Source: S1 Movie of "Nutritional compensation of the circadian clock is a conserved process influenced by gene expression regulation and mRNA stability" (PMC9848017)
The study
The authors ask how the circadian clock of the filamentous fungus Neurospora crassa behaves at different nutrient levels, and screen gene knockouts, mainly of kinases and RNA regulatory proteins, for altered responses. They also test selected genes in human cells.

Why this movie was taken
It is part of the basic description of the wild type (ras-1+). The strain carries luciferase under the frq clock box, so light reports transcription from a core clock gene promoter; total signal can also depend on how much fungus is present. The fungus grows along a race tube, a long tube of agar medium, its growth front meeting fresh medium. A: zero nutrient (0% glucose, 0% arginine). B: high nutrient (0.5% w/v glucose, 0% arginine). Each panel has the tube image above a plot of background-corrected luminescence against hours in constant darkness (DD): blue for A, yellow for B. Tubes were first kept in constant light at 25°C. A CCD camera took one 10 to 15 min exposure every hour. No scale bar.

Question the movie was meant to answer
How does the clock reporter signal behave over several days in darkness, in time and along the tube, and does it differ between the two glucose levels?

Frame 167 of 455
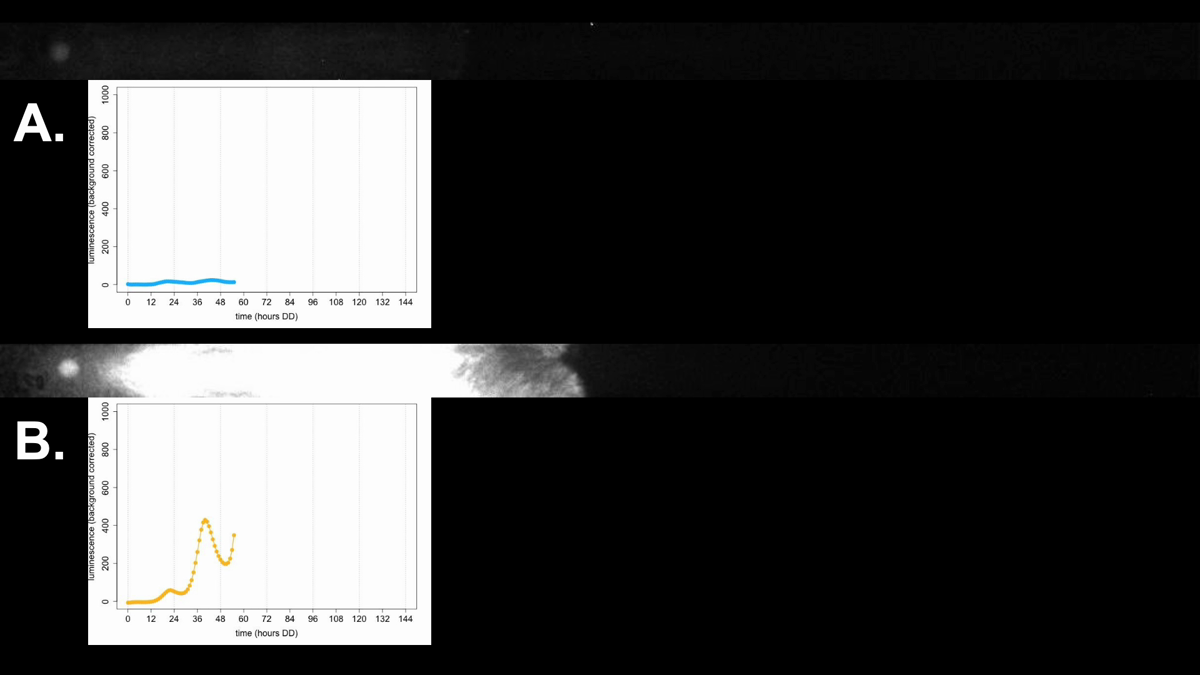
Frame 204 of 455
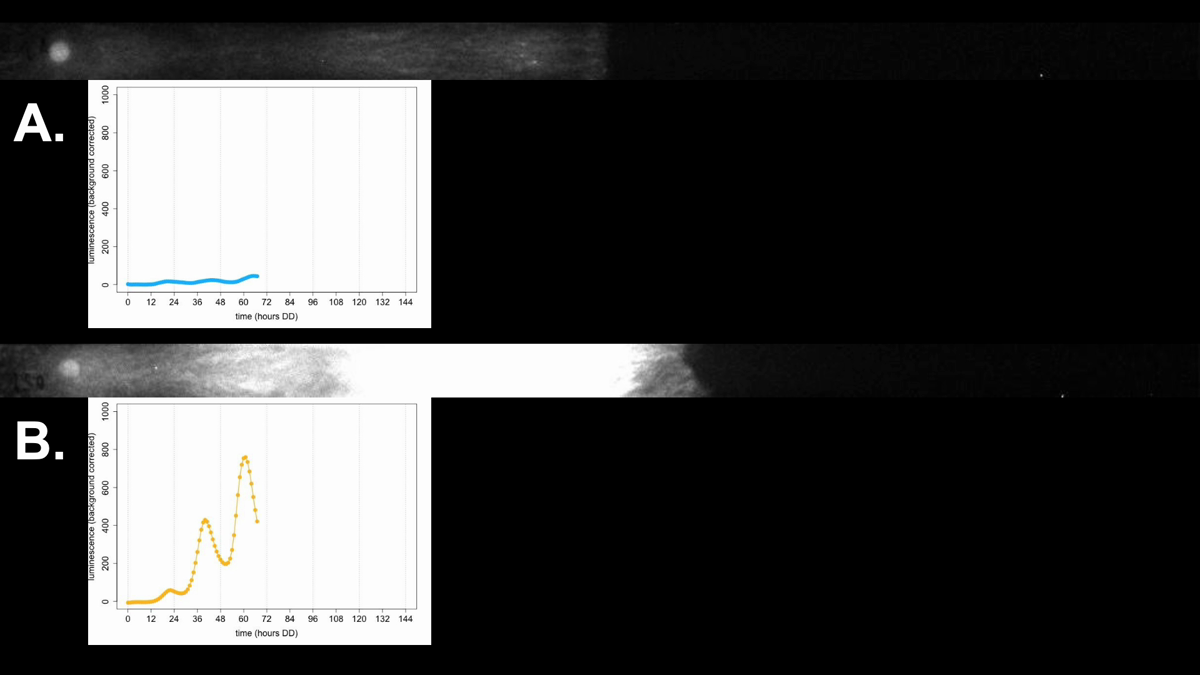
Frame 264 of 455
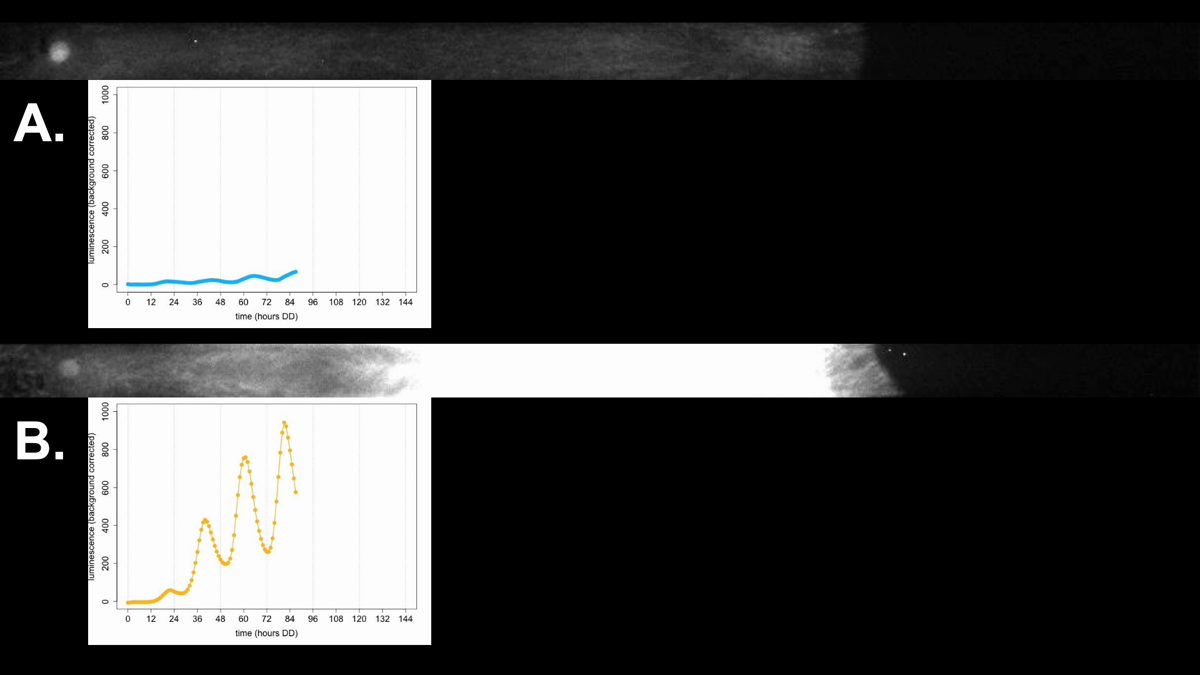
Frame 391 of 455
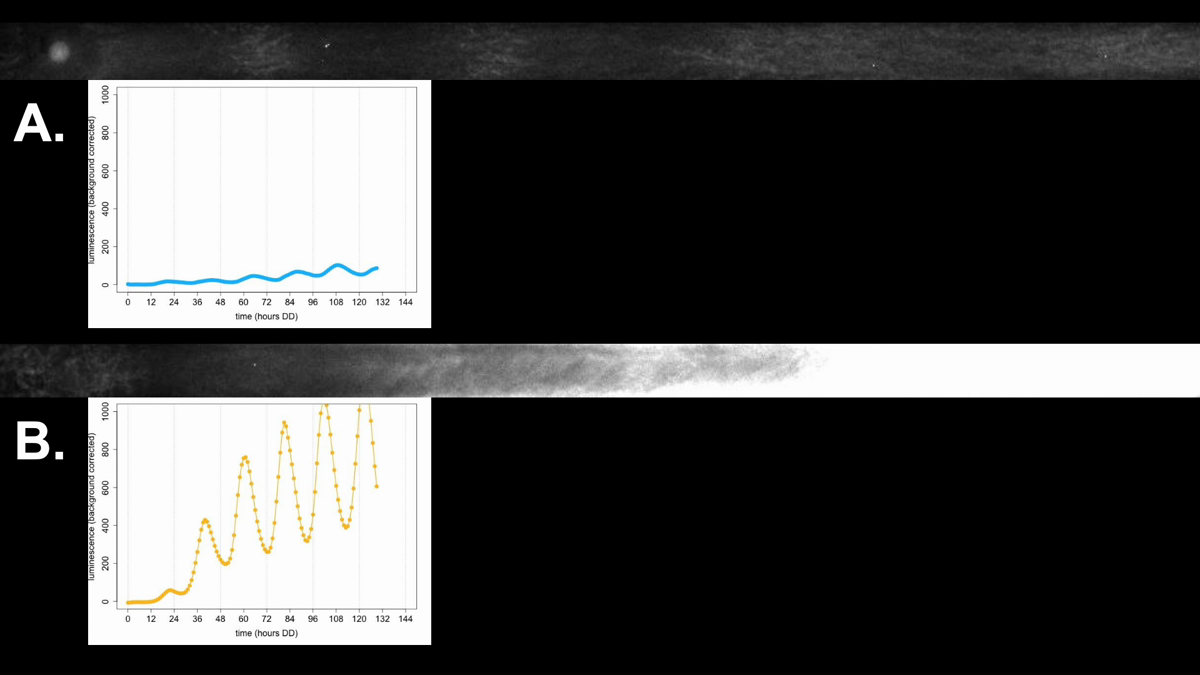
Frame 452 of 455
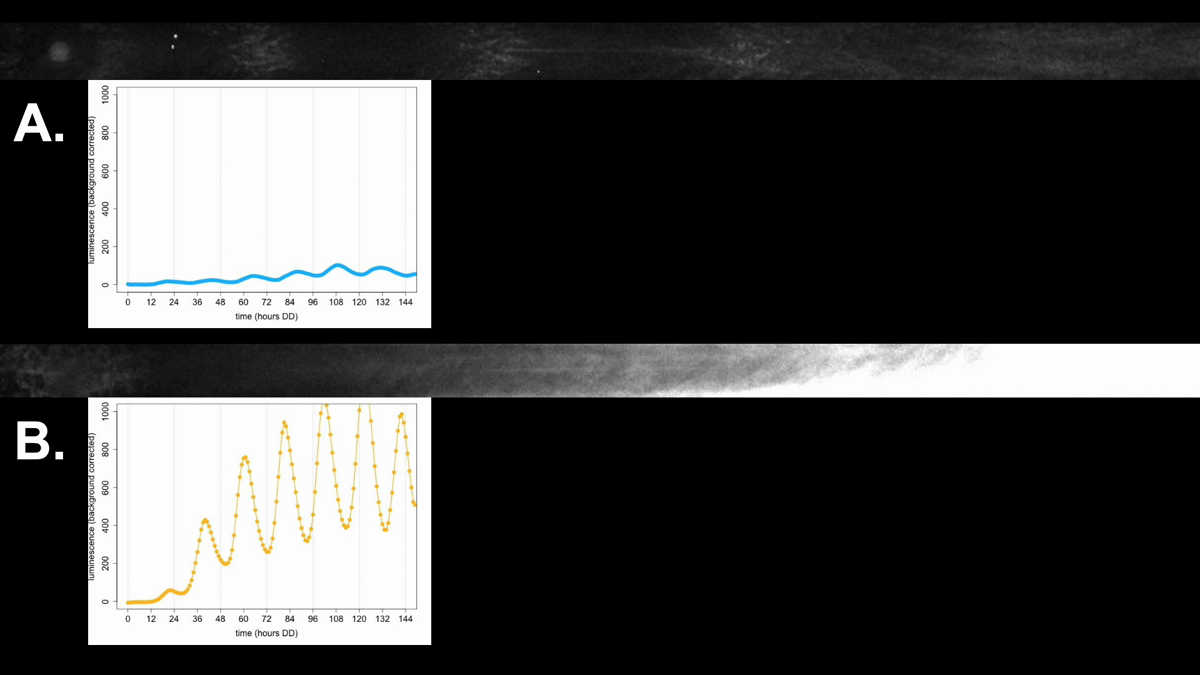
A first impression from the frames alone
Starved ras-1+ mycelium carries regularly spaced, fixed brighter patches, about one per day of growth. Frames: feathery brighter patches stay in place through the late peak and trough, so they are standing structures rather than travelling waves. Earlier notes place tip passage at about 35, 58, 78 and 98 h, roughly one cycle apart and near starved output troughs. The fed tube shows no matching series, although clipping could hide one. Knowledge: clear conidial bands usually need a background such as ras-1bd. Inference: when sugar is absent the clock may gate branching, aerial growth or conidiation at the front, leaving a spatial record of past cycles even in a strain that does not normally band.

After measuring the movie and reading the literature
Starved wild-type fungus leaves daily glowing bands
In one movie, a sugar-starved wild-type fungus leaves fixed brighter patches about one clock cycle of growth apart, matching the daily spore bands that the source paper already photographs and describes.

First, what could not be tested: there is one starved wild-type movie, no frq null, no constitutive reporter imaged along the tube and no spore count on this tube. The cause is therefore inferred, and the pattern below is one tube.

When Neurospora grows down a tube without sugar, the movie shows it leaving feathery bright patches that stay in place. Three are firm, near 260, 505 and 744 pixels; one near 107 and one near 1020 are weaker. Across five strips of the tube the first two firm bands appear in 5 of 5 at both late windows, the third in 3 and 4 of 5. The spacing repeats at 247-250 pixels, more strongly than in shuffled profiles (p=0.007, and none of 2,000). The growing edge passed the last four places 20-25 h apart, each 1-6 h after a trough of total light. Against a clean picture, the first gap is short (153 pixels), the outermost patch wanders, and at some earlier times a band is dimmer than its surroundings because moving bright zones cross the gaps. Blank glass ahead of the front argues against agar or condensation marks. The fed tube has no stable series where it is not clipped; farther out it cannot be read.

The best explanation is that these are conidial bands laid down about once per clock cycle. The source paper already reports them: Fig 1C shows bands in 2 of 2 starved ras-1 wild-type tubes and none in the fed tube, and the legend calls this surprising. That the glowing patches are the same bands is inferred from shape and spacing.

The other movies do not repeat the case. Δcpsf6 has fixed clumps, but Fig 4A labels it ras-1bd, a background that bands anyway. Starved Δset-2 is equivocal. Related papers opened show that wild-type strains band under special conditions, such as menadione or a catalase inhibitor.

One side observation may merit a look. In this tube the band positions reach their light peak before neighbouring gaps in 19 of 19 comparisons, by 1-9 h; the fed tube's readable part is uniform within about 2 h; Δcpsf6 agrees in 9 of 11. The comparisons are not independent and signal ageing or mixing could cause it, so I give it low probability. As handed in, the finding is confirmed, sensibly interpreted and already in the source paper.

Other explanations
1) Agar, glass or condensation (about 1%): uncolonised tube shows no such features. 2) Moving or phase-lagged reporter activity only (about 2%): moving zones exist and dominate at some times, but the firm bands stay put at late troughs. 3) Growth-linked banding not timed by the clock (about 4%): the intervals match the reporter cycle, but this is four passages in one tube with no frq null. 4) Brighter reporter per cell rather than more tissue: not separable. Relative rhythm amplitude dips near 260 and 505 (0.13-0.18 against 0.23-0.34 between), which suits extra steady light, but does not dip clearly at 744 (0.29-0.30 against 0.21-0.41 around it), which goes against a general rule.

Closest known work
PMC9848017 (opened, source): same genotype and medium, same banding, by photograph; left over is only that the bands can also be seen in the luminescence movie. PMC12525002 (opened in passages): ras wild type bands only on specific media such as menadione; same class, different trigger. PMC3229512 (opened in passages): wild type treated with a catalase inhibitor bands robustly, like sod-1; redox trigger, not starvation. PMC9831608 (abstract only): the clock runs under glucose starvation. PMC11326708 (opened in passages): tube densitometry in ras-1band only.

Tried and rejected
Simple threshold front arrival failed on background drift and scattered light; the connected-run front stuck near 260 px early. Steepest-edge tracking and the line fit agree to about 2 h. The Δcpsf6 front tracker jumped implausibly, so no passage times are given. My earlier use of Δcpsf6 as a repeat is withdrawn: it is ras-1bd. Free-period fits of local rhythm gave periods from 21.6 to 26.8 h, too loose to trust, so the phase claim rests on direct peak times. A matching fed-tube series was sought and not found where unclipped.

